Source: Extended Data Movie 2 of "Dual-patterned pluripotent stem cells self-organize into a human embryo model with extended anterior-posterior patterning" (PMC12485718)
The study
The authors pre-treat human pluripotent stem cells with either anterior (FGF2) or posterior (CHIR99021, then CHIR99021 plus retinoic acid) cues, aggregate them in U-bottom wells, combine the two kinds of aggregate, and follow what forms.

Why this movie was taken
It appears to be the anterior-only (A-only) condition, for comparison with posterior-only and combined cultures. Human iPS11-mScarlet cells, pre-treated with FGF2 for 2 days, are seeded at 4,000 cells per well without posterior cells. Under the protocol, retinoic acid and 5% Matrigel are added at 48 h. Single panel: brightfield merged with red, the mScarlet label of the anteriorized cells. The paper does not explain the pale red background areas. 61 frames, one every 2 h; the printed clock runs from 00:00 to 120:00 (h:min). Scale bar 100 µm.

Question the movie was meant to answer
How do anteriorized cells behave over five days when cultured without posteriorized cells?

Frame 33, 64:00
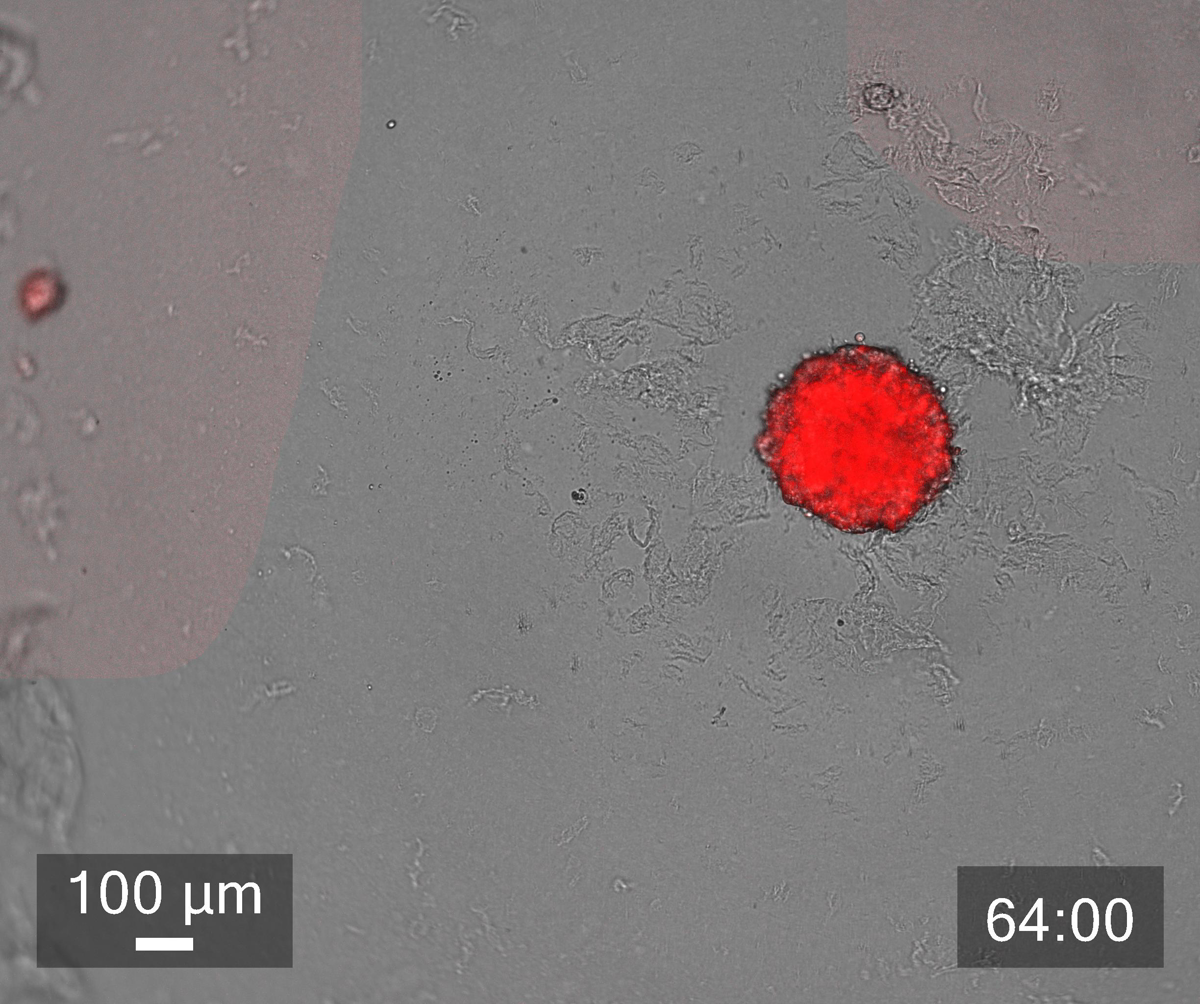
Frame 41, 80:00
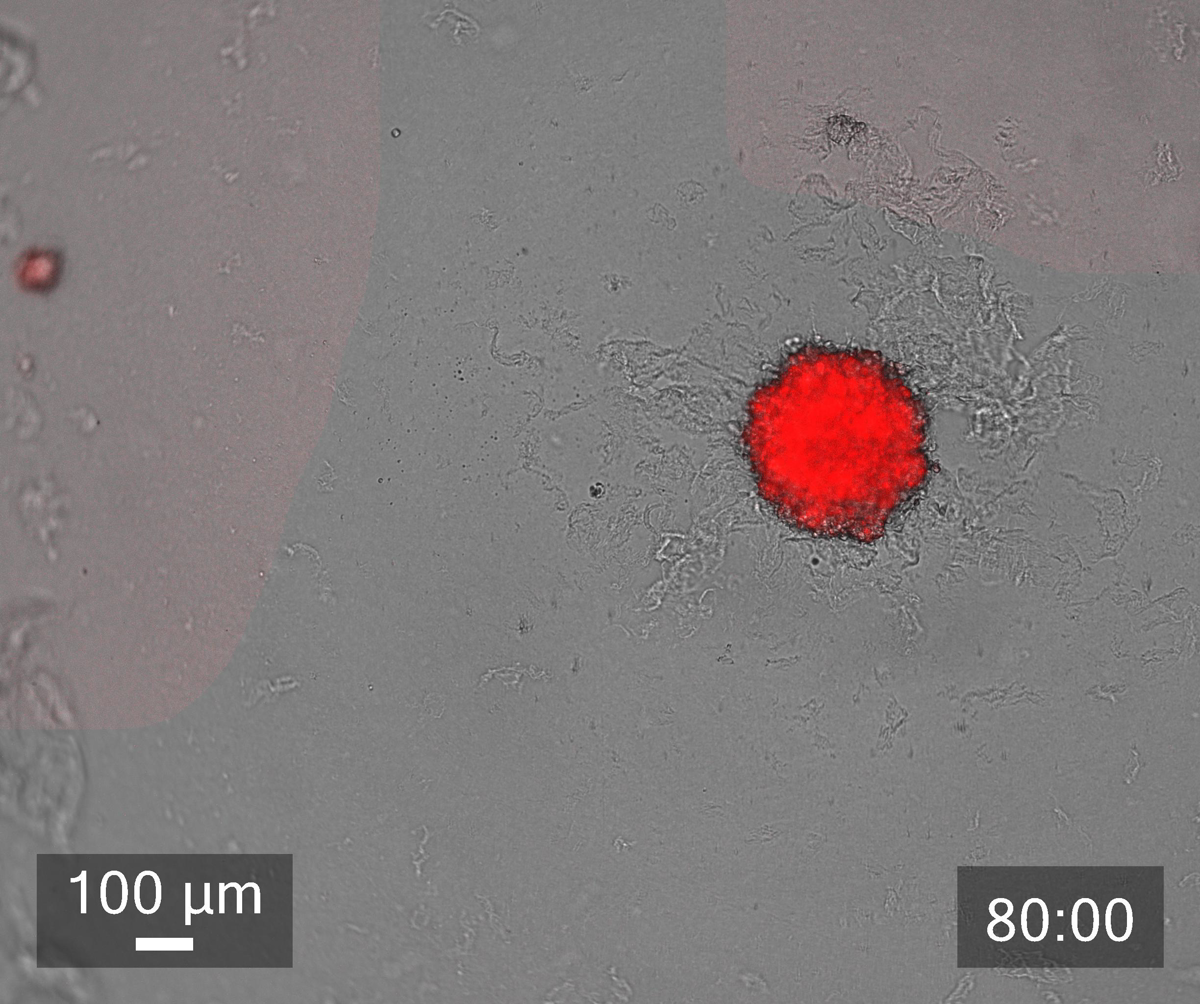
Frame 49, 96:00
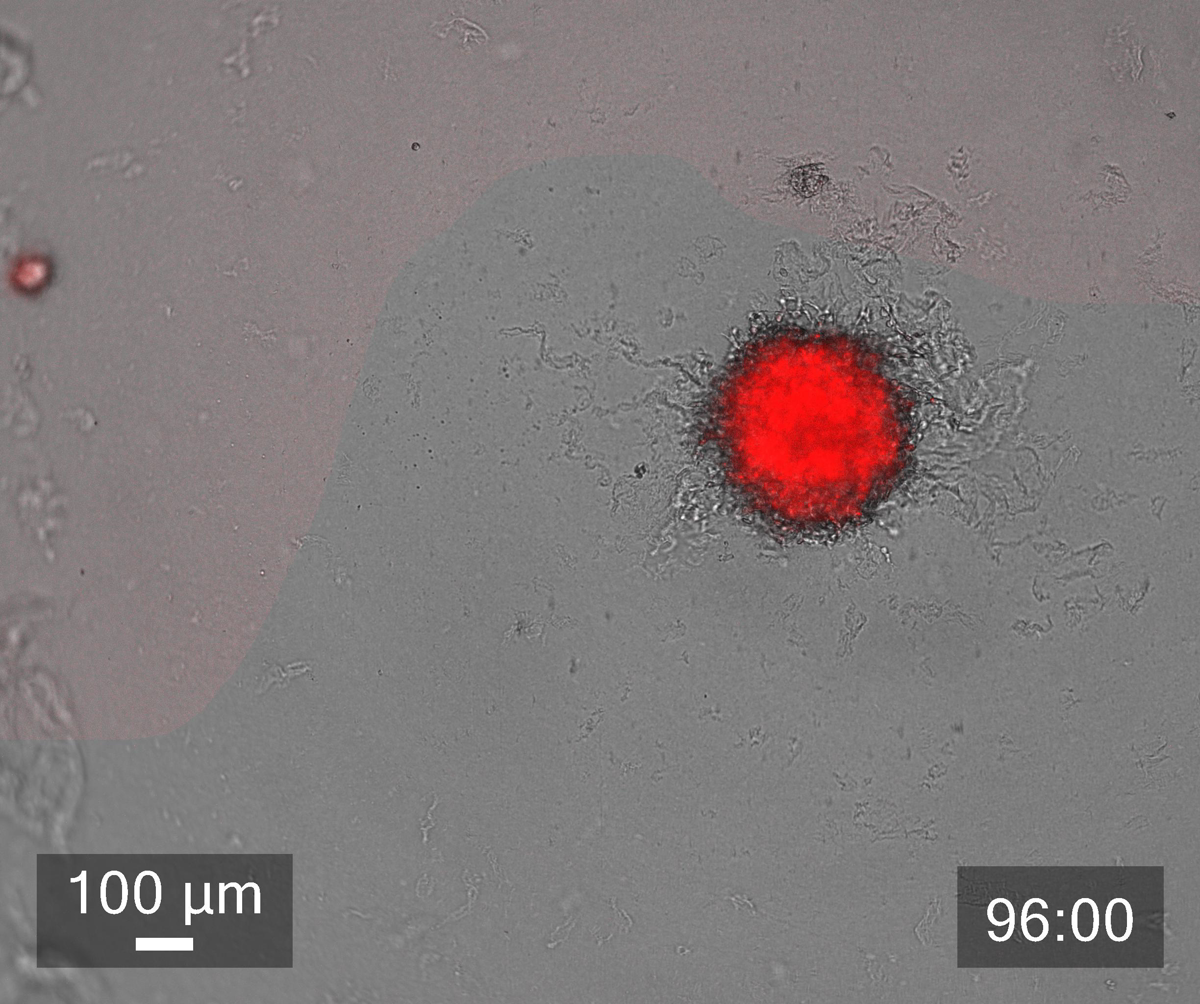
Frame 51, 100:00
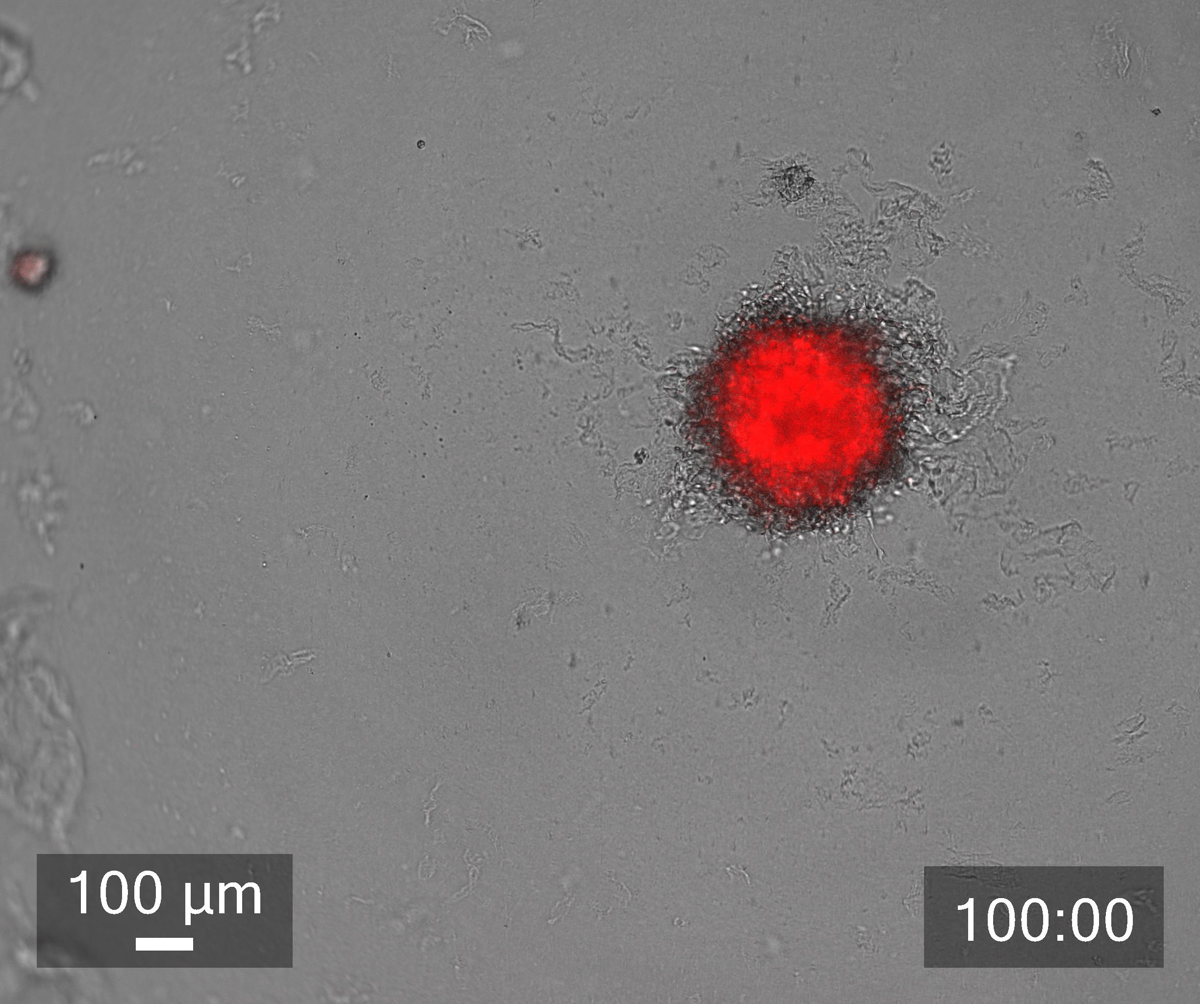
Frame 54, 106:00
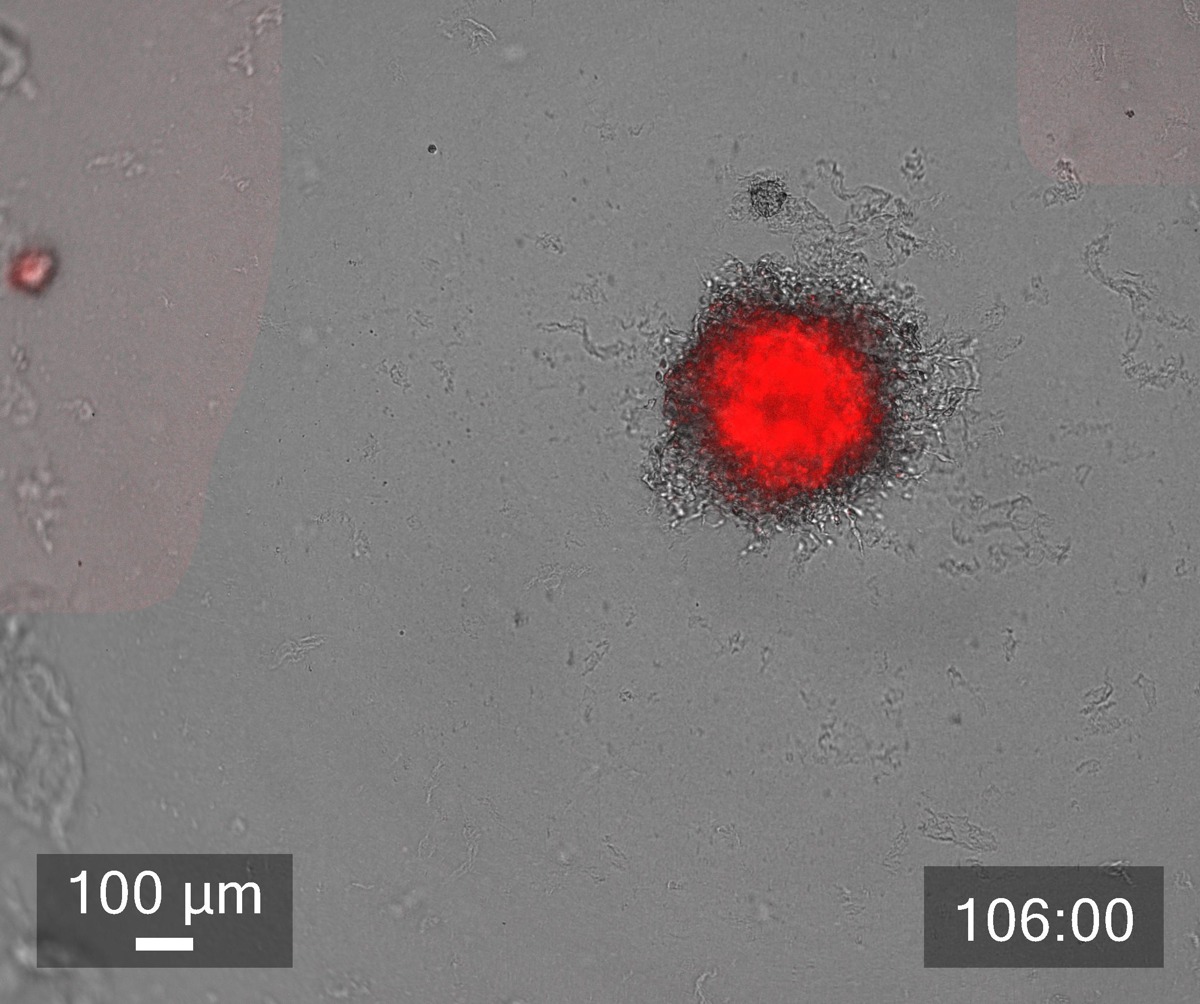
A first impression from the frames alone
Matrix pulling seems to switch on at about 72–80 h, together with the fringe, rather than when matrix is added. Seen: a dark particle on one flank barely moves relative to the well from about 54:00 to 72:00. It then advances steadily toward the aggregate by roughly 100 µm by 102:00, moving opposite to the aggregate's own drift. Folded matrix on another flank also speeds up late and is drawn into the fringe. The dark, strand-bearing rim starts in the same window. Known: cells in contractile tissues pull soft matrix through integrins and actomyosin. Inference: settling should slow with time, so a late, multi-sided acceleration suggests the cells become contractile or adhesive about a day after meeting matrix. One change of cell state, such as partial epithelial-mesenchymal transition, could drive both pulling and invasion. The background does not mention matrix remodelling by anterior-only cells.

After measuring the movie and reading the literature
Matrix drawn in early, pauses, then again
In one culture of human stem cells, added gel strands slid toward the cell ball at once, slowed about 18 hours later and then sped up again; one of the paper's two other cultures showed the same pause and restart, but no cell-free well was filmed to prove that the cells do the pulling.

The decisive tests are missing: no cell-free, fixed or inhibitor-treated well was filmed. What follows is seen; its cause is inferred.

The first reader saw a dark particle sit beside an anterior-only aggregate and, after about 72 h, advance on it, and proposed that cells switch on matrix pulling together with their dark fringe. The particle is real, one object to about 92 h and plausibly 102 h. With jitter removed, it closes on the aggregate at 1.0 µm/h over 60-68 h and 6.9 µm/h over 72-102 h.

It misleads about the rest. In this one A-only well matrix was already converging soon after addition. With common drift fitted out, inward speed was about 7 µm/h at 54 h, 2.8 at 66 h, 6.0 at 74 h and about 8 at 104-108 h. Tracks on the right, upper and left flanks share the early flow and the lull, but a sustained late speed-up holds for 17 of 17 left tracks and only about a third of the 16 right and 26 upper ones; the lower flank has one track. Before 68 h aggregate and matrix drifted left together, hiding contraction on the flank the reader watched. So there is an early phase, a lull and a second phase, not a switch from off.

The pause and restart recur in the posterior-only well but not in the combined one: 2 of 3. Late flow starting nearer the tissue occurs in 3 of 3, on the one flank measured in each. Settling should decay, not revive and recruit farther matrix, so I favour cell traction for the second phase, at about 65%. Against it: the fitted convergence point lies 120-300 µm left of the aggregate, early speeds match late ones on two flanks and near P-only tissue, and moving tissue confounds fixed bins in the other wells.

The fringe link is weak. Rim texture rises from about 78 h, an apparent 4-8 h after flow revives, in one aggregate, and drawn-in matrix may add to it. Posterior-only tissue accelerates without, by eye, such a fringe. Epithelial-mesenchymal transition is untested.

The source figures and passages opened show the late rim but no matrix movement; Figs 2-5 and other extended figures were not opened. Breast-cancer spheroids already show long-range inward matrix flow, with one landmark delayed about 50 h. What remains is the embryo-model setting and the pause: a new case of a known kind.

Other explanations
1. Settling or sliding on the U-bottom. For: matrix added at 48 h by a 150 µl exchange in U-bottom wells; early phase decays; convergence point is off the aggregate. Against for the late phase: revival and near-first onset. About 15% as main late cause; likely for much of the early phase. Untested.
2. Cell-free gel shrinkage. For: late flow in 3 of 3 wells. Against: near-first onset. About 10%. Untested.
3. Aggregate and matrix drift. For: aggregate drifts 222 µm left and 126 µm up; leftward common motion of about 3.8 µm/h before 68 h masks left-flank contraction and exaggerates the switch; sustained late speed-up is clear only on the left. Against: the minimum survives translation removal and appears in right, upper and left tracks. A definite contributor; about 5% as whole explanation.
4. Plate-wide event near 66-70 h. For: 2 of 3 wells pause together. Against: AP does not. About 5%; whether wells shared a plate is unknown.
5. One contractile EMT-like switch (first reader), a subset of cell traction. For: fringe and renewed flow overlap in 1 A-only well. Against: early flow, apparent flow lead, P-only acceleration. About 10%. Untested.

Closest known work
Nearest, opened: PMC13768457. MDA-MB-231 spheroids in round-bottom wells with basement-membrane extract pull tracked matrix landmarks inward at a mean 2.9 µm/h with invasion matrix (47.1 without), detectable over 500 µm away; one landmark was still for about 50 h until protrusions appeared nearby. Same: long-range inward flow, locally delayed onset. Left as new: a pluripotent-derived embryo-model setting, and an early phase then pause and restart (2 of 3 wells). Cause is shown in neither by the data here.
PMC11078555 (opened): breast spheroids and tumour explants contract collagen while cells escape; no consistent local correlation of displacement with spreading. Differs: collagen, cancer.
PMC11469962 (opened): parent human RA-gastruloid protocol; passages read do not report matrix displacement.
PMC7192581 and PMC7612859 (not opened; abstracts): tumour-spheroid forces in collagen; mechanics of Matrigel and collagen.
Searches for gastruloid and neural-organoid matrix traction gave no direct match.

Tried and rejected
Sector means in the well frame mixed translation with contraction; replaced by a fit separating them. Left-field affine convergence was negative or near zero in all three movies, because speed rises toward the tissue; it gives no support for uniform contraction of the left field and was replaced by plate-referenced bins. The convergence-centre fit missed the aggregate. Most right and upper tracks did not show the late speed-up. Particle matches after about 104 h discarded (score about 0.4). Only 17 of 60 tracks survive to 98 h, so late rates are biased to trackable matrix. The two plate windows disagree by up to 15 px; plate match for AP is modest, 0.43-0.62. A check failed; a check gave no output, its saved AP field was used and P-only rerun.

